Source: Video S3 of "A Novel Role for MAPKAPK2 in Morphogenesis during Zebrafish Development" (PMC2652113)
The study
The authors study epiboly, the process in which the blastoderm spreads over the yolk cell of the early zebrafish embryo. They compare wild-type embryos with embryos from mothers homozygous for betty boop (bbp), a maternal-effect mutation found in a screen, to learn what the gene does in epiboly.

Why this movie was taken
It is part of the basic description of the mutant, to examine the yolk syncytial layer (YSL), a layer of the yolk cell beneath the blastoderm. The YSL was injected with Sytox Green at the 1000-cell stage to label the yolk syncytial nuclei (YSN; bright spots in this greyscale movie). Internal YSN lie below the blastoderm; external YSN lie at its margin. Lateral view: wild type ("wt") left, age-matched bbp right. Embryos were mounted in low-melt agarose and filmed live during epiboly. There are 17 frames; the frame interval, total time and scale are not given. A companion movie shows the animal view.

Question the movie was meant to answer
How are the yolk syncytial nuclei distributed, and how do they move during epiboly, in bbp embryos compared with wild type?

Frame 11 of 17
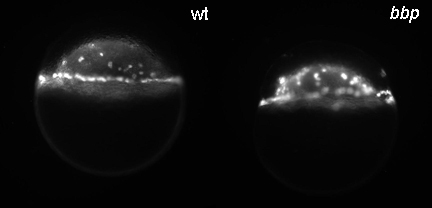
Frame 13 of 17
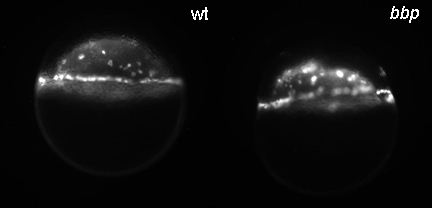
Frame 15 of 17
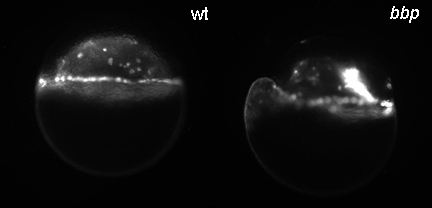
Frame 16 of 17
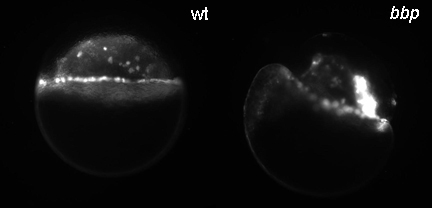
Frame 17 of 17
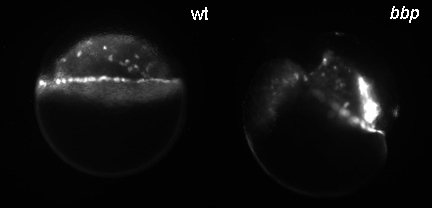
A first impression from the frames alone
Internal nuclei collapse as one sheet to the opposite margin while the facing external belt stays in place. Seen: between frames 12 and 15 most internal nuclei leave the flank that had spread, crowd at the top, then form one dense mass on the opposite shoulder whose lower end touches the margin. Nuclei ahead of the mass also slide toward that margin (frames 13-14). Over the same frames the external nuclei facing us remain a row of separate, rounded, fairly evenly spaced nuclei. Known: internal and external YSL are normally one continuous cytoplasm. Inference: the internal layer behaves like a tensed or contractile sheet that lets go at one side and stays anchored at the other, while the external layer is held separately. A simple purse string at the margin does not by itself predict such a one-sided sweep with the belt left behind.

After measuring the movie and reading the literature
Inner yolk nuclei sweep sideways before yolk bursts
In two of two filmed betty boop mutant fish embryos, nuclei under the cell cap left one side and crowded towards the other within minutes while much of the rim of nuclei stayed put; the authors reported this themselves, and the idea that a tensed sheet tears loose is untested.

The yolk cell carries internal nuclei under the blastoderm and external nuclei at its rim, in one syncytium. The finding says the internal set of a betty boop embryo is swept to one side before the yolk bursts while the rim nuclei facing us stay.

The mechanism comes first because it is untested: nothing in these movies reports actin, myosin or force, and cutting, drug and 3D tests cannot be run here. The one timing test possible spoke against a sweep independent of the margin. In S3 the flank outline is pulled inward at frames 10-11 and is moving out again when the flank empties. In S2 it goes in and out in the same way as the nuclei leave.

The movement itself is real in 2 of 2 bbp embryos with labelled nuclei and in neither wild type. In S3 the flank darkens from 100 to 31 grey levels over frames 12-15, the apex brightens briefly, then the opposite shoulder brightens; the dome centroid moves 30 px, wild type about 1.5. The facing external row moves about as much as debris on the embryo, so mostly by tilt. External nuclei on the failing flank are the exception: they scatter and are drawn into the bulge.

In S2, from the animal pole, lower-left interior signal falls from 5,606 to 782 in one frame while the external ring there is still visible. A sharp edge trails thin chains of nuclei. Rotation alone cannot do this. Close packing is less secure than it looks: the S3 clump is saturated, and in S2 spacing between detected nuclei hardly changes while detected numbers fall. The clump touches the margin in S3 only.

A connected internal layer that loses its hold during a strong shimmy and retracts fits the sharp edge, the streaks and the external nuclei left behind. Passive transport by the same shimmy fits nearly as well. In brightfield the yolk dome persists, so draining of the dome is unlikely.

The source paper already reports it. The internal nuclei 'withdrew from the location of a strong shimmying movement and collapsed into a small area', while external nuclei 'remained in place until the yolk cell burst'; Fig. 3S-V shows this embryo with an arrow, and the authors call the behaviour likely secondary. Figures 2, 4, 5 and 7 do not show these nuclei during the collapse. Related work measures recoil and flow in the external yolk cortex. What remains is an untested mechanical idea, which these movies neither support firmly nor exclude.

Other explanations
1. Passive transport by the shimmy, yolk/cytoplasm flow and asymmetric constriction (close to the authors' 'likely ... secondarily'). For: inward-then-outward flank movement in 2 of 2 embryos at the time of the sweep; one-sided pinching in S1. Against: most external nuclei do not travel with the flow and the trailing edge is sharp. About 40%; overlaps with the best reading, which differs only in needing tension inside the layer.
2. Rotation/projection. Against: debris and facing row move about 3 px at frames 13-14 while the flank empties and centroid moves about 10; same sweep from the animal pole. Under 5% as main cause; tilt contributes in frames 15-17.
3. Yolk dome drained so the layer shrinks with its support. Against: dome persists in S1 and S3. About 5%.
4. Display/focus artefact. Saturation and defocus exaggerate the clump and lower S2 counts, but flank emptying is unaffected in kind and the wild type beside it is steady. Under 2%.

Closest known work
Nearest: PMC2652113 (source, opened): same event, same embryo, same internal/external contrast and same link to the shimmy. Left as new: only the untested mechanism (tensed internal sheet releasing at one side) and the correction that flank external nuclei do move.
PMC8585776 (opened, passages): laser-cut recoil and actomyosin flow in the external yolk cortex; not the internal YSL, no nuclear collapse.
PMC7058935 (opened, passages): fak1a morphants with uneven YSN and distorted F-actin; no one-sided sweep.
PMC12912265 (opened, passages): migrating external YSN, yolk actomyosin flow; no internal collapse found.
PMC2783034 (opened, passages): aplnra morphant blastoderm disconnected from YSL nuclei; different.
PMC4632309 and PMC12132318 (opened; search words gave no match).

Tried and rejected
Claim from my first draft that the flank empties before the flank moves: withdrawn; finer outlines show an inward pull first and outward movement with the emptying in both embryos. Claim of measured compaction: downgraded. S2 Rg fell 34.7 to 17.5 px, but interior signal also fell 37,624 to 17,642 and nearest-neighbour spacing hardly changed. S3 'brightest pixels' spread is affected by saturation. Patch matching of internal nuclei fell to about 0.3-0.5 during the collapse; no single-nucleus tracks claimed. Part of a check crashed before S2 and was rerun as a check. Nine literature searches found no other report of such a collapse.

